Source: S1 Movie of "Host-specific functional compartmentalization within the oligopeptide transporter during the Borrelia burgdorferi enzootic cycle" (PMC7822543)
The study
Borrelia burgdorferi cannot make its own amino acids and imports peptides through an oligopeptide (Opp) transporter that has several peptide-binding proteins (OppA1 to OppA5). The authors use transposon mutants in single oppA genes, and complemented strains, and follow them in culture, in ticks and in mice.

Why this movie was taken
It is part of the basic in vitro description of the strains. It shows the wild-type parent strain (B31 5A18 NP1), as the reference for companion movies of an oppA mutant and its complemented strain. According to the text, motility was looked at in BSK-II culture medium. Single panel, darkfield microscopy, greyscale, no fluorescent marker: objects that scatter light, including the spirochetes, look bright on a dark background. The file has 298 frames of 672 by 550 pixels. Frame interval, total real duration, magnification and scale are not stated, and no clock or scale bar is visible in the two frames checked.

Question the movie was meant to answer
How do wild-type spirochetes look and move in liquid culture?

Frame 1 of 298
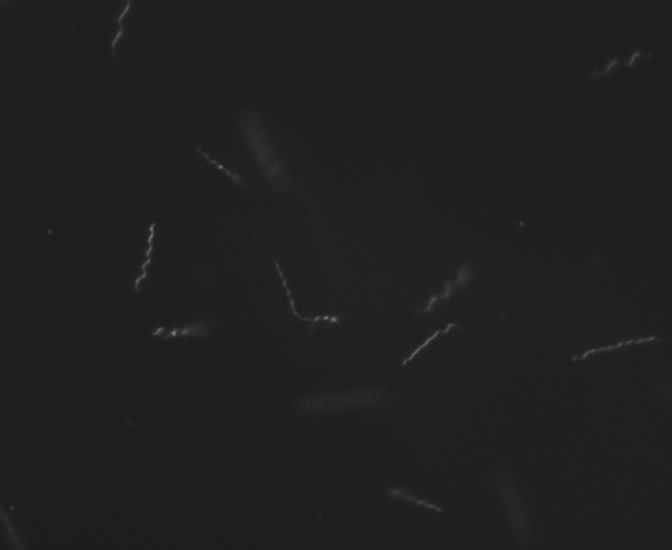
These are wild-type *Borrelia burgdorferi*, long, thin spirochetes in liquid medium, seen by the light they scatter. From other work, each cell carries a bundle of flagella near each pole, enclosed in the periplasm between the peptidoglycan-bounded cell cylinder and the outer membrane. These filaments are also skeletal: they bend the otherwise rod-shaped cylinder into a flat wave. Motors driven by the proton gradient rotate them, sending waves down the body. The cell runs when the bundles at its two ends turn in opposite senses, and flexes or twists in place when they turn in the same sense (PMC7225975). The Opp transporter feeds this cell imported peptides, so the parent strain sets the baseline for asking whether losing one OppA changes shape or motility.

The population is dispersed, with no clumps, and the cells keep their regular waves, indicating that the periplasmic flagella are assembled. Some look zigzag and others nearly straight or beaded, probably the same flat wave seen from different sides. Cells lie at many depths, several blurred and one tilted out of focus; which of them float freely and which touch the glass cannot be told yet. One cell is sharply bent near its middle, perhaps flexing or hinged at a division site. A single frame cannot show swimming.

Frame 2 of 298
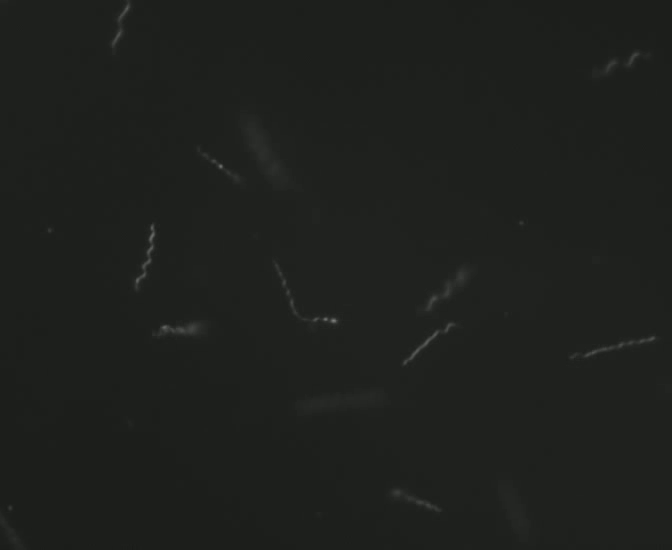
One cell is already reworking its shape while its neighbours hold theirs. The tilted spirochete near the zigzag cell has lost its separate bright crests: its sharper end has dimmed, and light is now spread along the middle and toward the blurred end. Its body has barely moved along its length, so this is not yet a run. Probably its periplasmic flagella are turning and shifting the wave along or around the cylinder, although a slight change in tilt or depth would also redistribute the scattered light. The cell at the far side has also slightly re-bent one tip, consistent with activity of the flagellar bundle at that pole, but the change is small.

The other cells keep their places and wave patterns, and the sharply bent cell keeps its angle. One frame step is too short to call them non-motile, or to separate flexing from a division hinge.

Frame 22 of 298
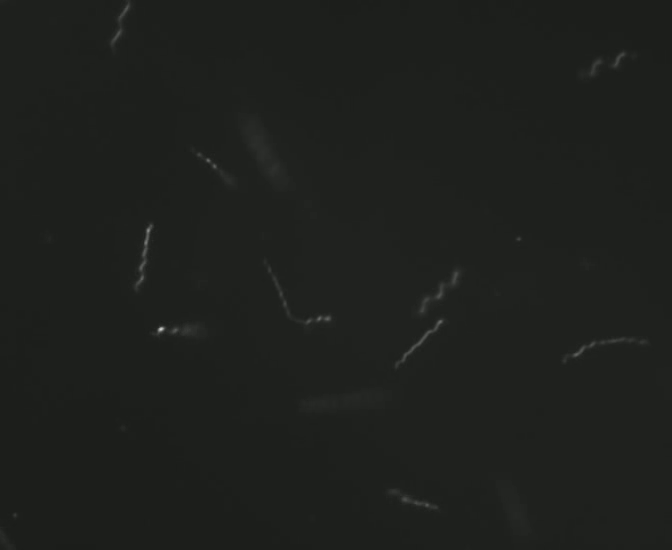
Several spirochetes are now clearly working their bodies without going anywhere. The cell at the far side first sags slightly with one tip re-bent, around frames 3 to 8, straightens, and then over about three frames bows the other way into a deeper arch that it holds, with its ends about as far apart as before. The cell with a hooked end straightens that hook. This fits flexing, which in other work occurs when the two flagellar bundles turn in the same sense, so their thrusts oppose and the body bends instead of running. A bent body turning about its long axis could also bow first one way and then the other.

The zigzag cell flattens to nearly a straight line and regains its zigzag in the same place, over and over, about every four or five frames. That supports the earlier idea of one flat wave seen from different sides, probably turning about the cell axis. The tilted cell's crests also shift in almost every frame, so its motors are probably active too.

The sharply bent cell keeps its angle, which weakly favours a hinge over flexing. It drifts sideways with several neighbours, probably carried by the medium. No cell shows a sustained run.

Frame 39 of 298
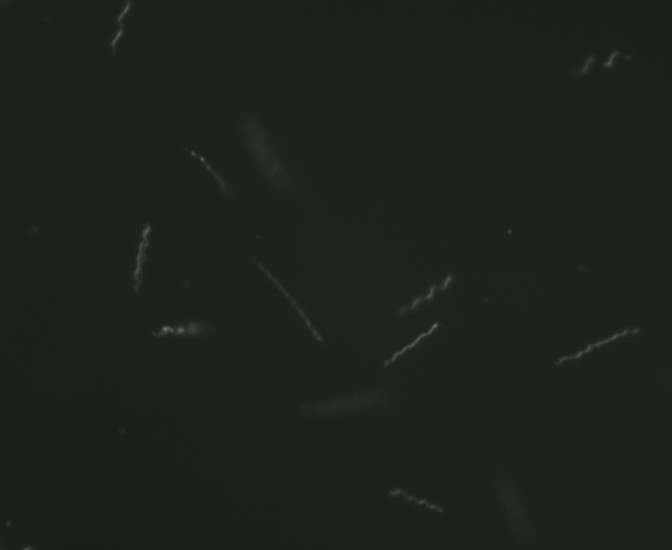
The sharply bent spirochete has opened out, so its bend was not fixed. Its corner begins to widen between frames 25 and 28, is almost gone by frame 31, and stays gone through frame 39. One arm swings while the far end only drifts, and the length along the body is about unchanged, so one intact cell has unfolded. This weakens my earlier preference for a hinge: the straightened body shows no gap, and a flex released as a flagellar bundle changed its rotation would fit, although a flexible division site could also open.

The arched cell at the far side also relaxes, with a brief slight re-bend before it straightens. Neither cell follows with a run. The zigzag and tilted cells keep reshaping almost in place, consistent with continuing motor activity. Small particles drift the same way as several cells, supporting flow of the medium; the cells that lag may be in slower fluid or held near the glass.

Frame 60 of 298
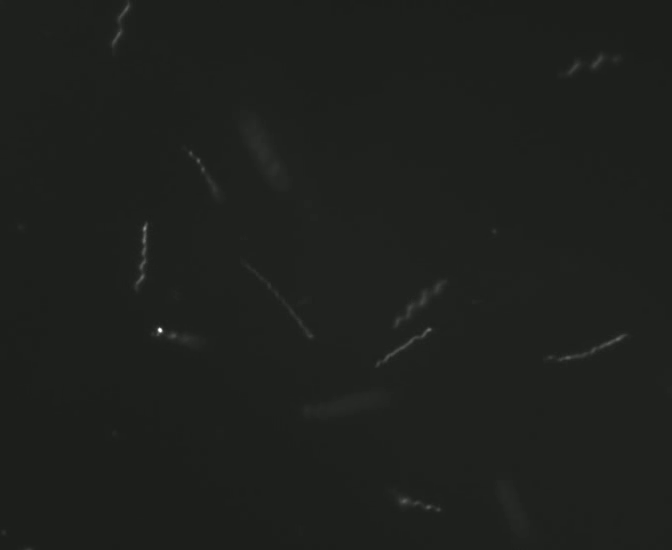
Several spirochetes keep turning or bending in place, and the long cell in the centre shows it best: it bows to one side, straightens, bows to the other side by frame 53, then straightens and bows back by frame 60. The cell at the far side likewise goes from an arch to a sag, with an S-shape between two sags. A gently curved body rolling about its long axis would look like this, but so would alternate flexing. My earlier reading of the arch as flexing was therefore too firm.

The zigzag cell smears in some frames and is sharp in others, so it probably moves appreciably within one exposure. The tilted cell gains an intense spot near its sharper end that vanishes at frame 53 and returns, probably a body segment passing nearly end-on rather than a lasting bleb.

The motors are probably working, but no cell runs; several still drift together with the particles. The cell at the upper edge hardly changes, so activity differs between cells.

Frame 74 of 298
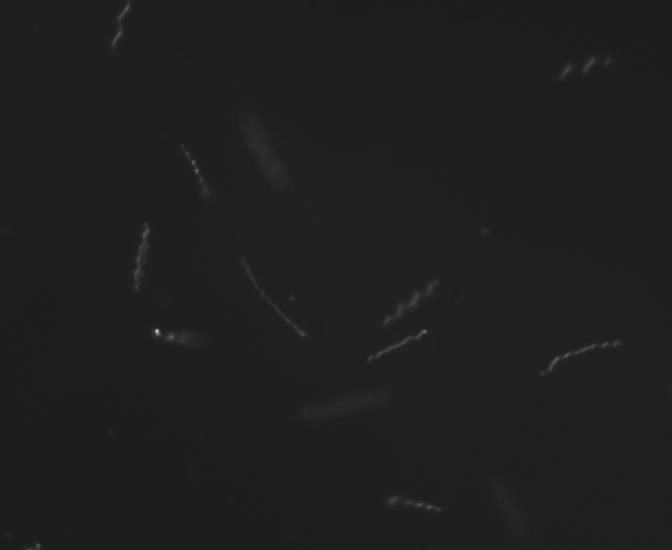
The central and far-side spirochetes now show a rhythm: each bows to one side, straightens, bows to the other and returns in about nine frames. The central cell repeats its frame 60 bend at 69 and its frame 65 bend at 74, and the far-side cell goes from sag to arch and back almost in step. Two matching cycles favour a curved body rolling about its long axis over irregular flexing, although sparse sampling could hide faster turns. The upper-edge cell keeps its shape, arguing against shared vibration.

In other work, the cell body counter-rotates against the turning periplasmic flagella, so rolling would report active motors. Yet neither cell advances beyond the slow sideways drift of its neighbours, so this rotation is probably generating little net thrust, perhaps because their waves are shallow.

The zigzag cell again alternates between sharp and smeared. The tilted cell's bright spot persists, weakening my reading of a passing segment: a pole seen end-on or a bleb is possible.

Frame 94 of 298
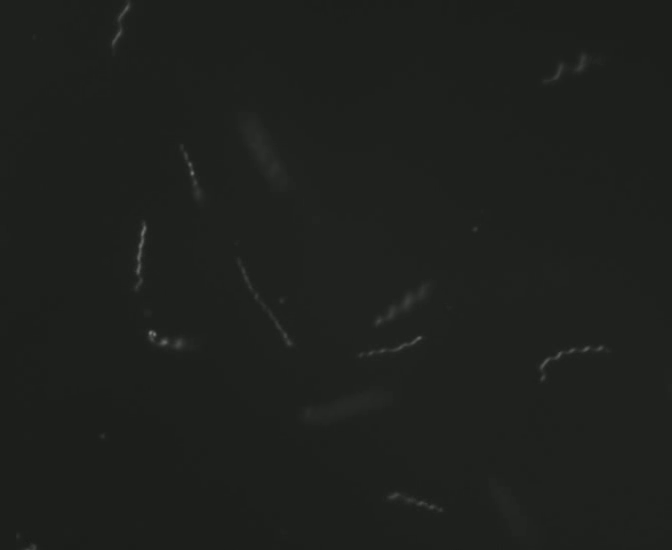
The far-side spirochete now bends mainly near one pole. After straightening by frame 81 it arches by 84, and its end then turns into a hook that persists through 94 while the rest of the body stays gently curved. A bend confined to one end suggests that the flagellar bundle there is pushing differently from its partner, as in flexing, though a change in viewing angle could exaggerate it.

The central cell keeps rocking, with bows about as deep as before. It bows one way at 82, passes through straight at 84, bows fully the other way by 85, rests nearly straight from 88 to 91, and is bowed back by 93. Like bows return after about eight to eleven frames, so a curved body rolling about its long axis still fits, with an uneven pace or some flexing.

The tilted cell's bright spot opens into a tiny ring joined to the body by 91 to 94, favouring a curled pole seen nearly end-on, without excluding a bleb. Its reshaping has become slow and smooth, so its motors may be turning slowly or pausing. The zigzag cell runs through smooth, crested and smeared views about every three frames, or faster if it turns more than once between frames, so it is probably still turning quickly. Several cells drift on with the particles, and none runs.

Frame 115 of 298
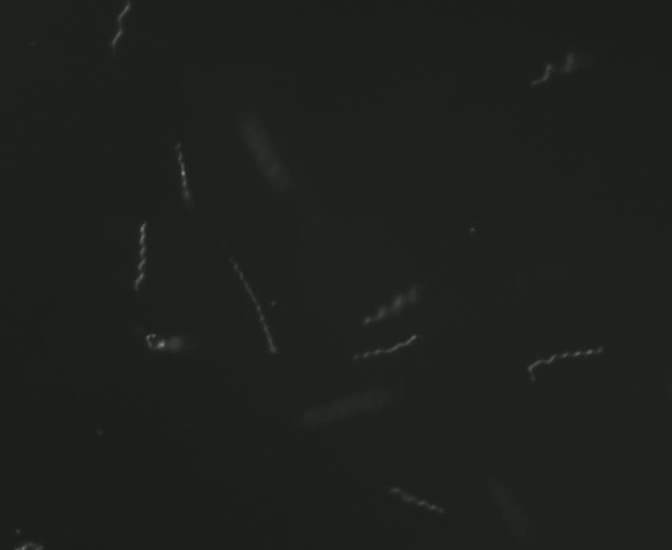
The spirochetes are still reshaping without running, and the poles are now the most informative part. The tilted cell's tiny ring opens into a hook by about frame 105 and stays open through 115, strongly favouring a curled pole over a bleb. It changes only gradually, so this cell is probably turning very slowly. Its opposite end stays blurred, so the cell still spans several depths.

The far-side cell keeps its hooked pole on the same side in every frame while the rest of its body slowly straightens. A continuously rolling cell should sweep that hook around, so this one has probably stopped rolling, or turns very slowly, with the bundle at that pole holding the bend; a lasting local curvature would look similar.

The central cell, by contrast, reverses its bow five times: between frames 94 and 96, by 99, by 106, by 109 and again at 115. Like bows return after about seven to thirteen frames, so its turning or flexing continues but is uneven. The zigzag cell still goes from smooth to crested and back about every three frames, so it is probably turning quickly throughout. Neighbouring cells in the same medium therefore differ widely in activity. Several cells drift with the particles, and the upper-edge cell remains unchanged.

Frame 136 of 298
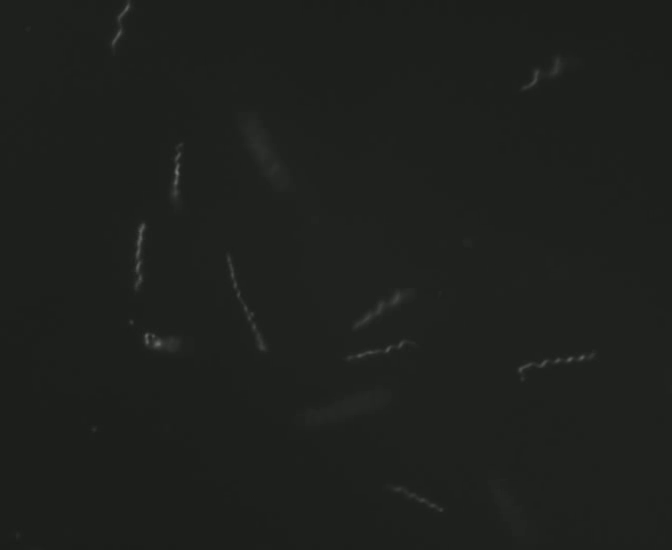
The spirochetes keep bending and turning in place, and the central cell again reverses its curve. It straightens by frame 122, bows the opposite way by 125, then partly relaxes, keeping that bow through 136. This unequal timing again fits irregular rolling or flexing rather than steady rotation. A small particle reaches its side near frame 122 and stays there, alternately overlapping the body and standing clear. If attached, it could report body rolling, but chance proximity and jitter remain possible.

The neighbouring cell below the blurred wavy one loses its upturned tip and bends it the other way by 125, probably from local flagellar activity or a change in viewing angle. The zigzag cell goes on cycling between smooth, crested and smeared views about every three frames, so its rapid turning has not let up while the central cell held its bow.

The cell above the zigzag one gradually pivots with little advance. Its blurred lower end suggests it spans depths, so shear in the medium could turn it without propulsion. The far-side cell retains its hooked pole, and no cell runs.

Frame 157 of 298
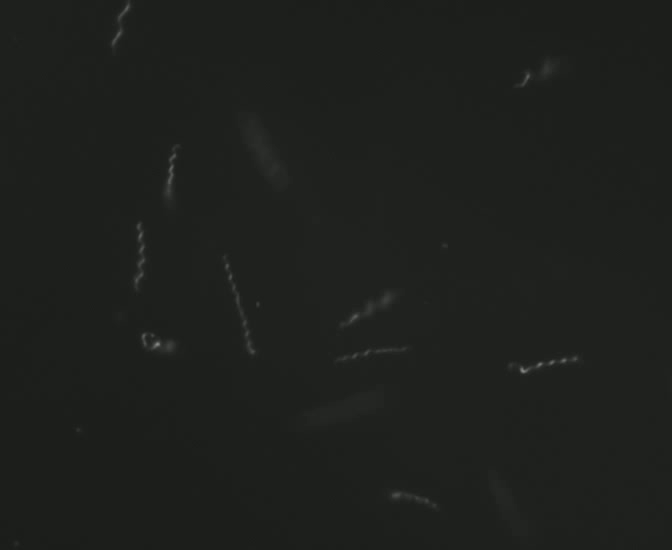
The central spirochete keeps reversing its bow, but unevenly. Its earlier curve fades by frame 138; it bows the other way, most strongly near 144, swings back by 147, reverses again by 151 and holds that curve to about 155, then nearly straightens by 157. Seven frames separate two like bows here, while the curve before them lasted much longer, so this is not steady rotation. A curved body rolling intermittently fits, and alternate flexing remains possible. The small particle beside it is left behind as the cell drifts, so it was not firmly attached and does not report body rotation.

The far-side cell's hooked pole finally moves: it opens from about frame 147, and by 153 to 157 the tip points outward beyond a bright corner while the body's slight curve reverses. The flagellar bundle there has probably changed its action, or the cell has rolled; the bend was not fixed in direction.

The zigzag cell still alternates about every three frames and blurs into a doubled outline at 147, as a body turning fast enough to smear within one exposure would. The lowest cell bows as one end brightens and blurs, probably tilting in depth. None runs; several keep drifting together.

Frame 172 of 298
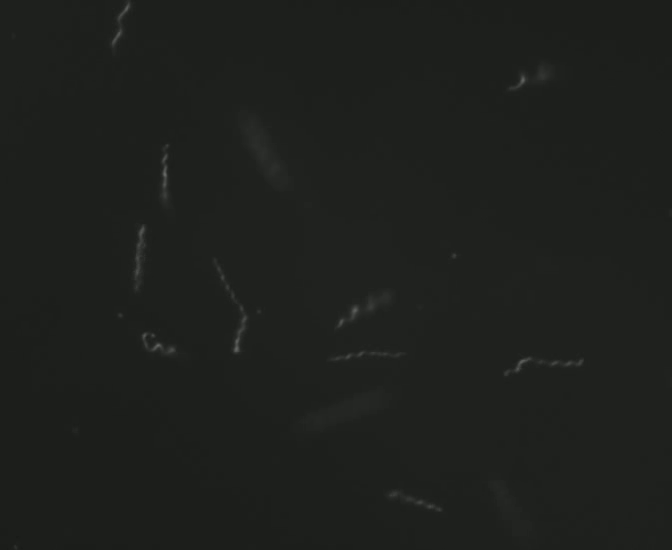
The central spirochete now folds sharply instead of rocking gently. It bends slightly one way by frame 165, then reverses, and between 167 and 172 a corner forms near mid-body while the lower arm swings round and the other arm stays fairly straight. Rolling a gently curved cell could not make so tight an angle with both arms staying largely in focus, so this is probably true flexing, and rolling alone no longer explains this cell. The two flagellar bundles may be pushing against each other where they meet near mid-body; a flexible division site could also set the corner.

The far-side cell reverses its polar bend: the bright corner fades and the tip now bends the opposite way, through a change in the bundle there or rolling. The tilted cell's blurred end sharpens into crests as it levels, while its other pole stays hooked. The zigzag cell still alternates between crests and smear. None runs.

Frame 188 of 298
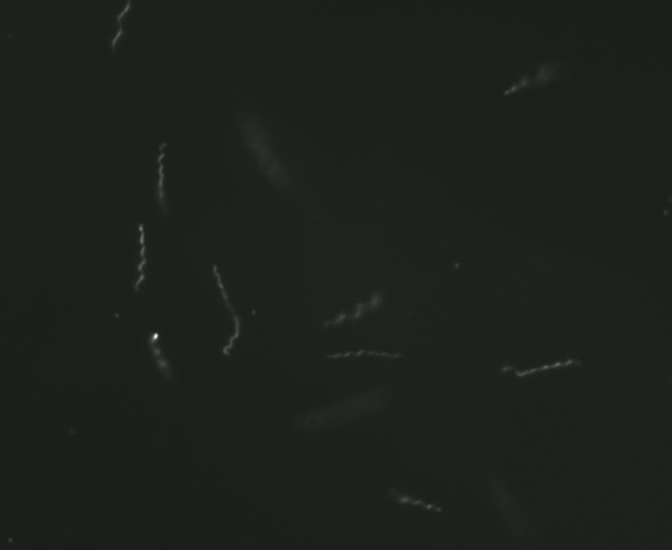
The tilted spirochete breaks a long quiet spell and swings its whole body round. Between frames 173 and 177 its long axis turns by roughly fifty degrees, blurring as it goes, while the hooked pole stays near the same place. It then settles close to the new direction, nearly still from 181 to 188. A swing this sudden, with no matching jump in its neighbours, is more likely motor-driven than carried by flow, and the pole is probably held at the glass. During the swing the hook faces one way at 177 and the other at 180, then contracts into an intense spot, again favouring a curled pole seen end-on over a bleb.

The far-side cell changes the side of its polar bend. Between 172 and 180 the tip passes through a small bright spot, blurs and emerges on the opposite side, and the body goes from an arch to a sag, so rolling is more likely than re-bending within one plane.

The central cell's corner rounds and its lower arm curls slightly further, but the bend stays on the same side, supporting sustained flexing; a fixed corner at a division site now seems less likely. The zigzag cell abruptly slows: it holds crests from 177 to 185, turns over at 186 to 187, and holds crests again. No cell runs.

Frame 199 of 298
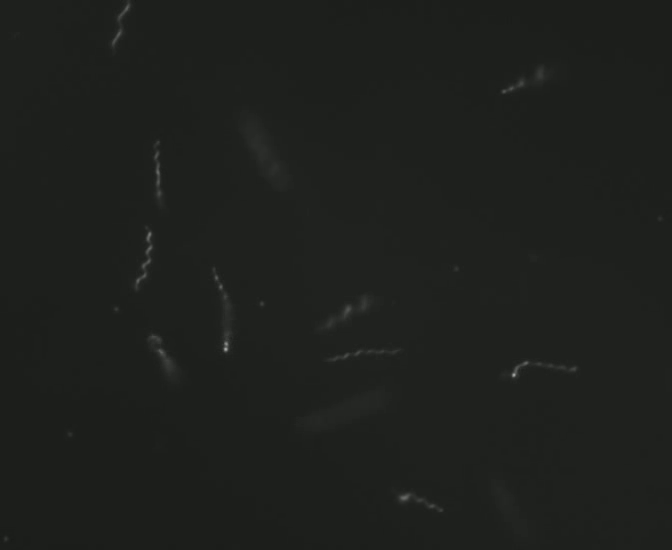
The bent spirochetes now appear to be rolling with their bends held in place. In the central cell, the elbow blurs from about frame 192 while both ends stay sharper, and the lower arm foreshortens until its tip is a pair of bright dots at 199. Unfolding within the focal plane would not blur only the middle, so the bend has probably swung toward or away from the viewer. My last note took this fold for flexing alone: the cell probably bent first and is now turning while bent.

The far-side cell's pole passes through a bright spot and emerges on the opposite side by 192, while the main body's slope also reverses. This near-mirror change strongly supports rolling of the whole cell, probably from body counter-rotation against the periplasmic flagella.

The tilted cell leaves its pause at 194 and reshapes in almost every frame; its spot opens into a hook and then a small ring, further supporting a curled pole. The zigzag cell does the reverse. It keeps almost the same crests from 193 to 199, where it earlier cycled every three or four frames, so its turning has nearly stopped. Motors in neighbouring cells are thus probably switching state independently. None runs.

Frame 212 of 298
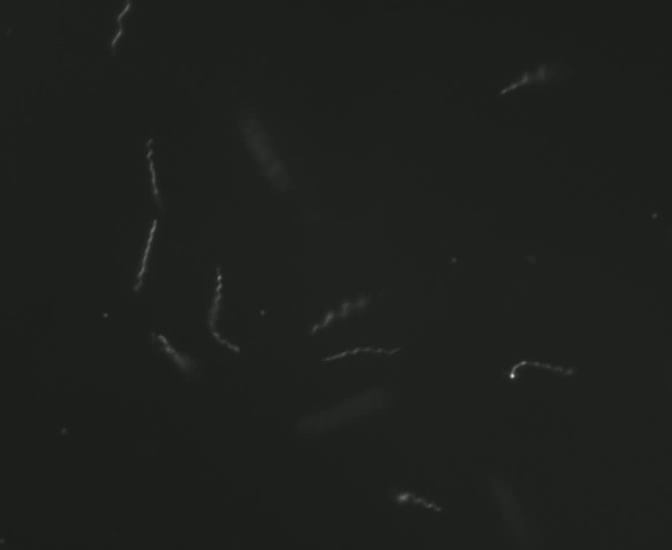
The central spirochete has brought its bend round to the opposite side, as a rolling cell that keeps its bend would. Its foreshortened lower arm passes through a nearly straight outline around frames 203 to 205, then lengthens into view, and the elbow points the other way by 210 to 212. The mid-body stays softer than both ends, so the elbow probably still lies at another depth. A fresh flex could add to this, but would not by itself explain the foreshortening.

The zigzag cell loses its crests between 201 and 205 and stays almost straight through 212, probably pausing with its flat wave edge-on. Its ends also move slightly apart, which a simple edge-on view would not produce, so the cell has probably levelled or its wave has flattened a little too.

The tilted cell's ring briefly collapses to spots, reopens, then narrows into an almost straight end, again consistent with a curled pole changing orientation. The far-side cell keeps its bent pole on one side. None runs.

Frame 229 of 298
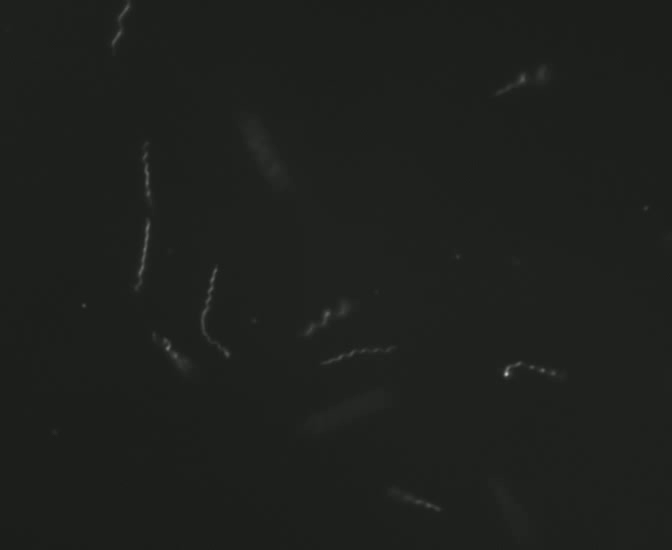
The central spirochete has probably slowed or paused its roll with the bend now facing across the view. Its blurred mid-body sharpens, and the lower arm is seen in full by frame 229. The elbow stays on one side throughout, relaxing slightly around 223 to 226 and then tightening. That late change suggests some flexing, though a small turn remains possible.

The tilted cell's curled pole changes its appearance in almost every frame, passing repeatedly between a ring and a line of bright spots, as at 217, 220, 223 and 226. It is probably turning quickly, though no clear period can be read. The zigzag cell leaves its pause: crests return near 218, 222 and 226, with smooth views between, a cycle of about four frames.

The cell above the zigzag one keeps drifting and swinging its lower end toward the zigzag cell's free end. At the start of the movie those ends lay more than a zigzag-cell length apart, so the two are separate neighbours being brought together, probably by flow, rather than sisters still linked. None runs.

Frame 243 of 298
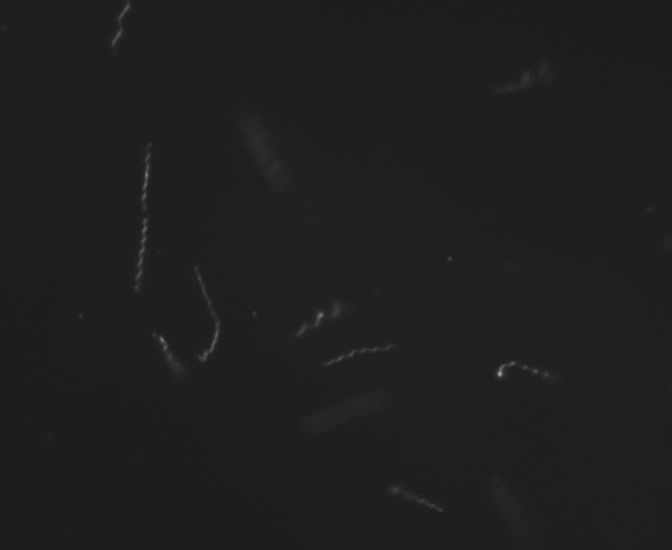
The central spirochete leaves its pause and turns over quickly. Its bend loosens slightly by frame 236. At 238 the cell looks nearly straight, with a doubled, foreshortened lower arm, and by 241 the elbow points the opposite way and stays there to 243. The upper arm also changes from crested to a smooth line, as a flat wave would when turned edge-on. Whole-cell rolling with the bend retained is the likeliest reading. The flip takes about five frames, against ten or more last time, so its rotation is intermittent, though some re-flexing may contribute.

The cell above the zigzag one has now swung in until their facing ends almost meet, and at 243 the dark gap nearly closes into one faint, crested line. Because this cell came in from more than a zigzag-cell length away, the line is two neighbours lying end to end, perhaps at slightly different depths, and not one dividing cell. The zigzag cell's outer pole stays where it was while its near end shifts, as if that pole were held to the glass.

The tilted cell's curled pole keeps changing between spots and a hook. The far-side cell holds its polar bend, and none runs.

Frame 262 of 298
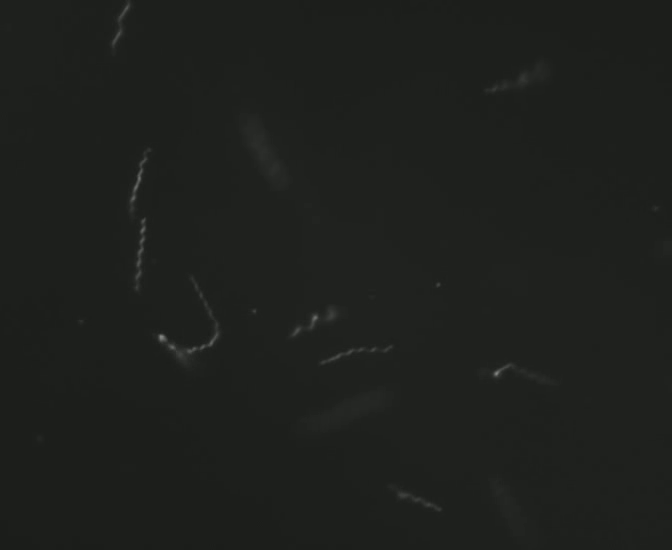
The central spirochete tightens its fold without turning over. Its lower arm swings steadily round from about frame 249, while the elbow stays on the same side and both arms remain fairly sharp. The angle closes within the focal plane, so this is mainly flexing, probably with the two flagellar bundles working against each other, although a small roll could add to it. By 262 its tip overlaps the tilted cell. That cell is not visibly displaced, so they may simply cross at different depths.

The cell above the zigzag one slides past it: their facing ends step out of line from 246 and are clearly offset by 259 to 262. This is what two separate neighbours would do, one drifting and the other held by its outer pole. The zigzag cell still alternates between smooth and crested about every four frames.

The far-side cell's hook opens from about 253, with a faint extension beyond its bright spot as the body blurs, probably a bent pole turning through depth. No cell runs.

